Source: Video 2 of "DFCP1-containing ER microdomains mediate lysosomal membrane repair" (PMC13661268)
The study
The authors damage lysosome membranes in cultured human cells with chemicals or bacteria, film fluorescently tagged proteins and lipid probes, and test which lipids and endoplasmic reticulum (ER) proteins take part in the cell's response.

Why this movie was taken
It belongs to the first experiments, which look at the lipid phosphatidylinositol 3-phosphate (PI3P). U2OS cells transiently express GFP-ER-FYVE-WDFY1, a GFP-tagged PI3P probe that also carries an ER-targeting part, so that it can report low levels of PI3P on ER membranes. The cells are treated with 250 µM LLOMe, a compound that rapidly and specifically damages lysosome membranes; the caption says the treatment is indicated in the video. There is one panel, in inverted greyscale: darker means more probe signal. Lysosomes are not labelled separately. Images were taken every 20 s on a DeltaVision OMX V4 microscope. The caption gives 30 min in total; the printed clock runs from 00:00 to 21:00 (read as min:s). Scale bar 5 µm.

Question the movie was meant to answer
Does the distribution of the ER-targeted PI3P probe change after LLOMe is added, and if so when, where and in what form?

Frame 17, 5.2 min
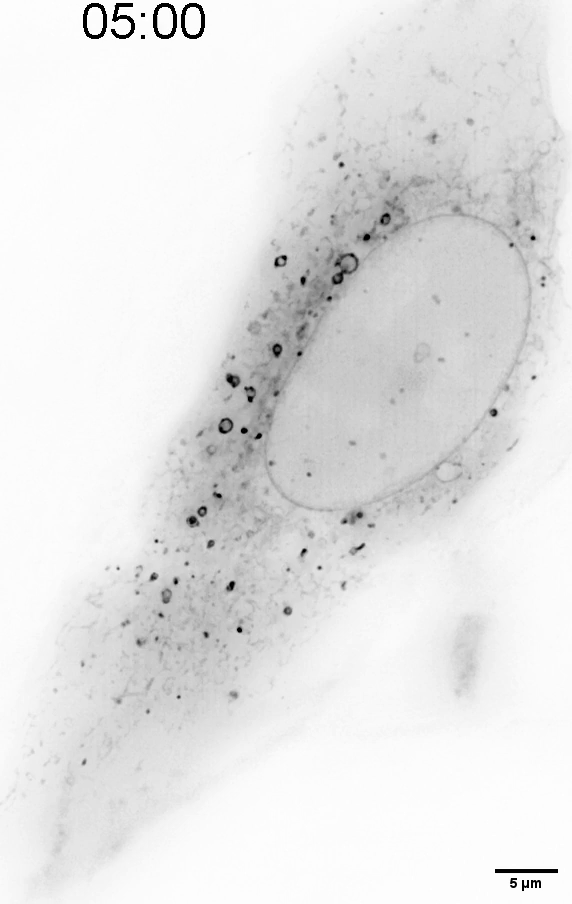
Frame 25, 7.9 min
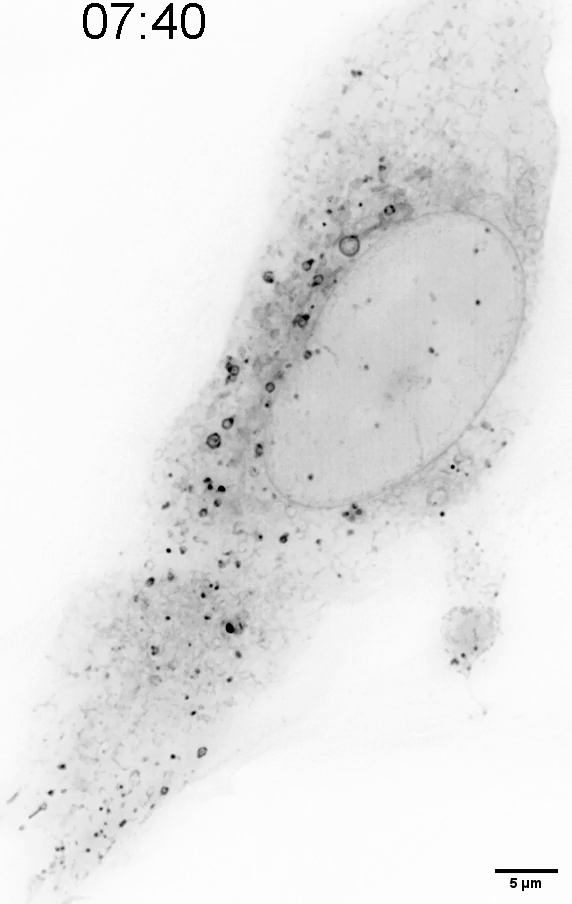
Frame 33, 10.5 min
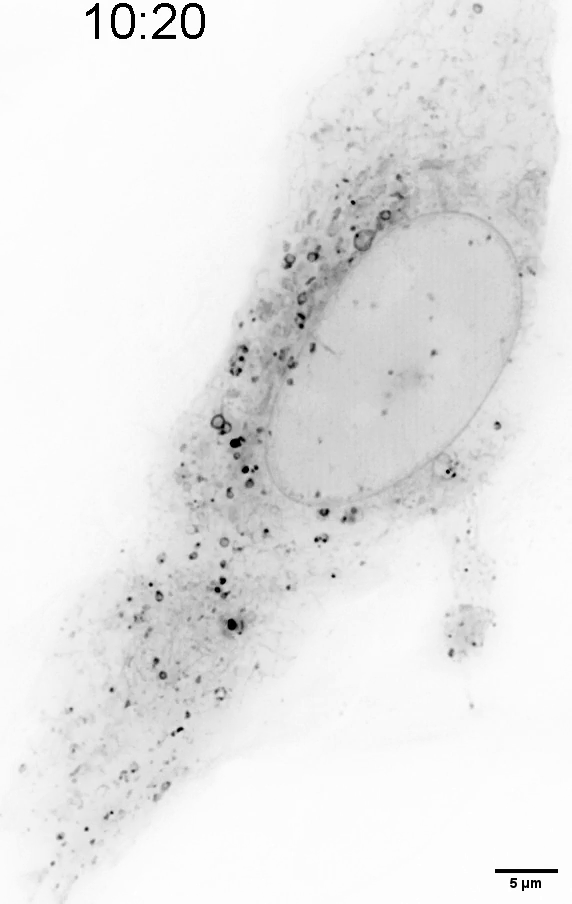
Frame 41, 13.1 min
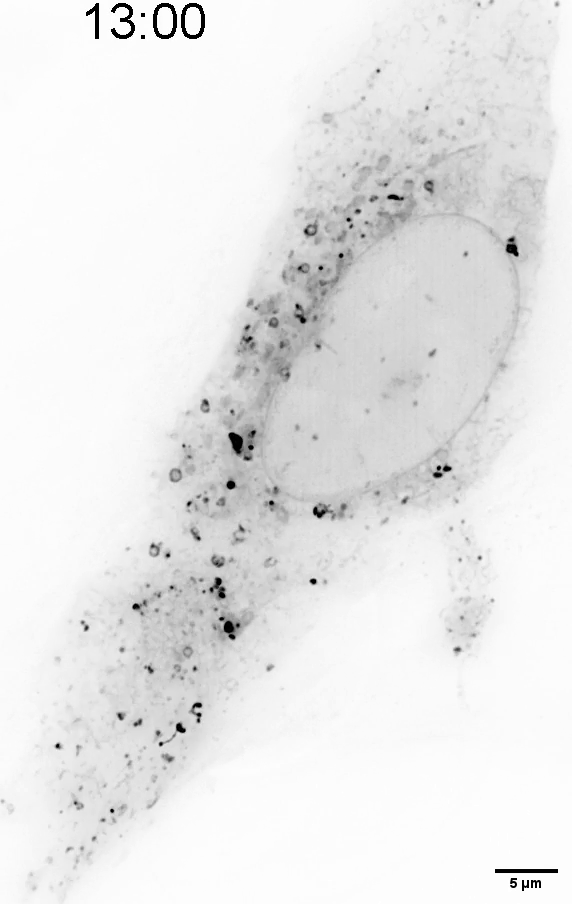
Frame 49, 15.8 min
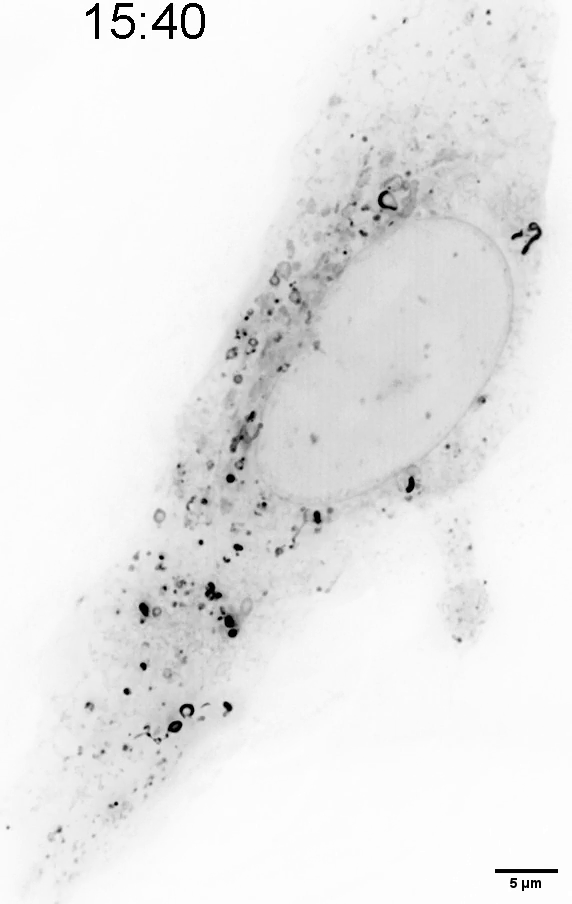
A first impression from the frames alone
One site runs the whole course: pale vacuole, docked puncta, merged cap, thick ring. Seen: about one minute after LLOMe a pale, thin-rimmed vacuole stands beside the nucleus (4:20-5:00) and shrinks by 5:40. At nearly the same place a pale ring then holds one or two sharp puncta (from about 7:00), three or four by 11:00-13:00, and by 13:40-14:00 one dense cap, which curls into a thick ring by 20:20. Inference: the compartment that swells first may be the damaged one that later collects PI3P. The signal would then start at separate docking points that merge over minutes, rather than rising evenly round the membrane. Merging puncta could be PI3P-bearing vesicles delivered to the site, or ER contact patches zippering together. It is not shown that the early vacuole and the later ring are the same compartment.

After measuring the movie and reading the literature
PI3P spots on one vacuole become a ring
After a lysosome-damaging drug is added, one pale vacuole beside the nucleus gains a bright spot of lipid probe at its edge, then several, and over about 14 minutes the site turns into a cap and then a thick ring; whether the early vacuole is a swollen damaged lysosome, or even the same compartment as the ring, is not shown.

Three tests this idea needs could not be run: a lysosome marker, an ER marker and fast 3D imaging at this site. What follows is what one channel at 20 s can show.

Lysosomes damaged with LLOMe call in ER patches rich in the lipid PI3P. Does one place in this cell show the whole history of such a patch, and does the receiving compartment swell first?

The sequence is seen. About a minute after LLOMe a probe-poor, thin-rimmed vacuole, roughly 1.3-1.75 µm across, stands against the nucleus. It does not vanish at 5:40 as first read; it deforms and is still found at 7:20. The first bright spot appears at 5:40 at its edge, 11-12 px from its centre in frames 19-24 and 10-12 px in frames 32-36. In frames 26-29 the nearest disc is 14-20 px away, so the link is broken there. Two or three spots are resolved by 11:00-13:00, one cap by 13:40-14:00, then a closed thick ring of 1.6 µm with tubules. Summed signal is roughly flat while spots become one body, then more than doubles; one spot dims rather than clearly joining, and saturation makes late values lower bounds.

How often? Of seven capped sites I examined in this cell, four began as several separate spots, three of these reached a closed ring, one was unclear, and two did not show spots; one of those darkened as a compact ring. With DFCP1, the ER protein that reads PI3P, two of five other movies show spots joining (Videos 10 and 11). Video 12 starts from one bar, and in Video 11 the loop later reopens.

The swelling part is weak. The focal plane shifted just as the vacuole appeared, so it may have come into view. A second compartment touches it. A pale vacuole came first at one of seven capped sites, and of two pale spotted vacuoles only one made a cap.

Spots gathering into a ring is seen; ER origin, joining rather than delivery, lysosomal identity and swelling are inferred or untested.

The source paper reports ring-shaped and tubular domains here, and for DFCP1 puncta becoming larger structures by fusion and fission. I found no account of an early vacuole, but no figure could be opened. The closest other paper I opened links lysosome stretching to VPS13C-made ER contacts. This is a clear new example of something largely reported, plus an open, single-case question.

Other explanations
1. Focus change reveals an existing vacuole (about 50% for the onset). For: sharpness roughly halves over frames 12-15 as it appears. Against: it stays through the refocus at frame 22 and is found at 24. Removes 'swelling' only.
2. Vacuole and ring are different neighbouring compartments (about 45%). For: two abutting thin-rimmed compartments from frame 18, a grey-filled neighbour beside the ring at frame 59, disc hits 14-20 px from the punctum in frames 26-29. Against: the punctum lies at one radius in frames 19-24 and again in 32-36.
3. PI3P-bearing endosomes delivered rather than ER domains forming in place (about 25%). For: mobile probe-positive vesicles before LLOMe; a mobile dark spot touches the rim in frames 15-16. Against: the source ties these domains to VAPB-positive ER. Not separable at 20 s.
4. Ordinary omegasome or lysophagy ring growing from one spot (about 15%). Against: several separate spots and two opposed arcs before closure.
5. Even rim rise: against it at the named and beaded sites, but not excluded at the right-hand site.
6. Saturation giving apparent merging (about 10%). For: peaks saturate from about frame 38. Against: shape changes from blobs to arc to ring.

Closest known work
Nearest, PMC13661268 (the source, opened): same drug and pathway; DFCP1 goes from puncta to larger structures by fusion and fission and partly encircles LGALS3-positive lysosomes. Left as new: a stepwise history of one site with the PI3P probe, and a vacuole present at that site beforehand (one case, identity unproven).
PMC13328759 (opened, passages only): LLOMe causes ER-lysosome wrapping needing VPS13C and PI4K2A; hypotonic swelling or bead stretching recruits VPS13C. Differs: no PI3P probe and no spots gathering into a cap in the passages read.
PMC10329651 (opened, passages only): starvation omegasomes with DFCP1 dots and rings. Differs: autophagy, not damaged lysosomes.
PMC9562894 (abstract only): omegasomes start as small puncta that grow in diameter, then shrink.
PMC9559593 (abstract only): lysosomes swell in hypo-osmotic stress.
PMC7617826 (abstract only): ATG9A vesicles deliver PI4K2A to damaged lysosomes, a precedent for vesicle delivery.

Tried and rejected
Even rim rise: does not fit the named or beaded site but is not excluded at the right-hand site. Swelling predicts a cap: came out against as a rule (vacuole first in 1 of 7 capped sites; 1 of 2 pale spotted vacuoles progressed). Whole-movie count of pale discs before and after LLOMe: unusable, 29-46 hits per frame before LLOMe. Repeated frames: only the title card. Video 3 as an ER test: weak in overview, not zoomed. SAR405 movie as a LLOMe control: caption names SAR405 only.

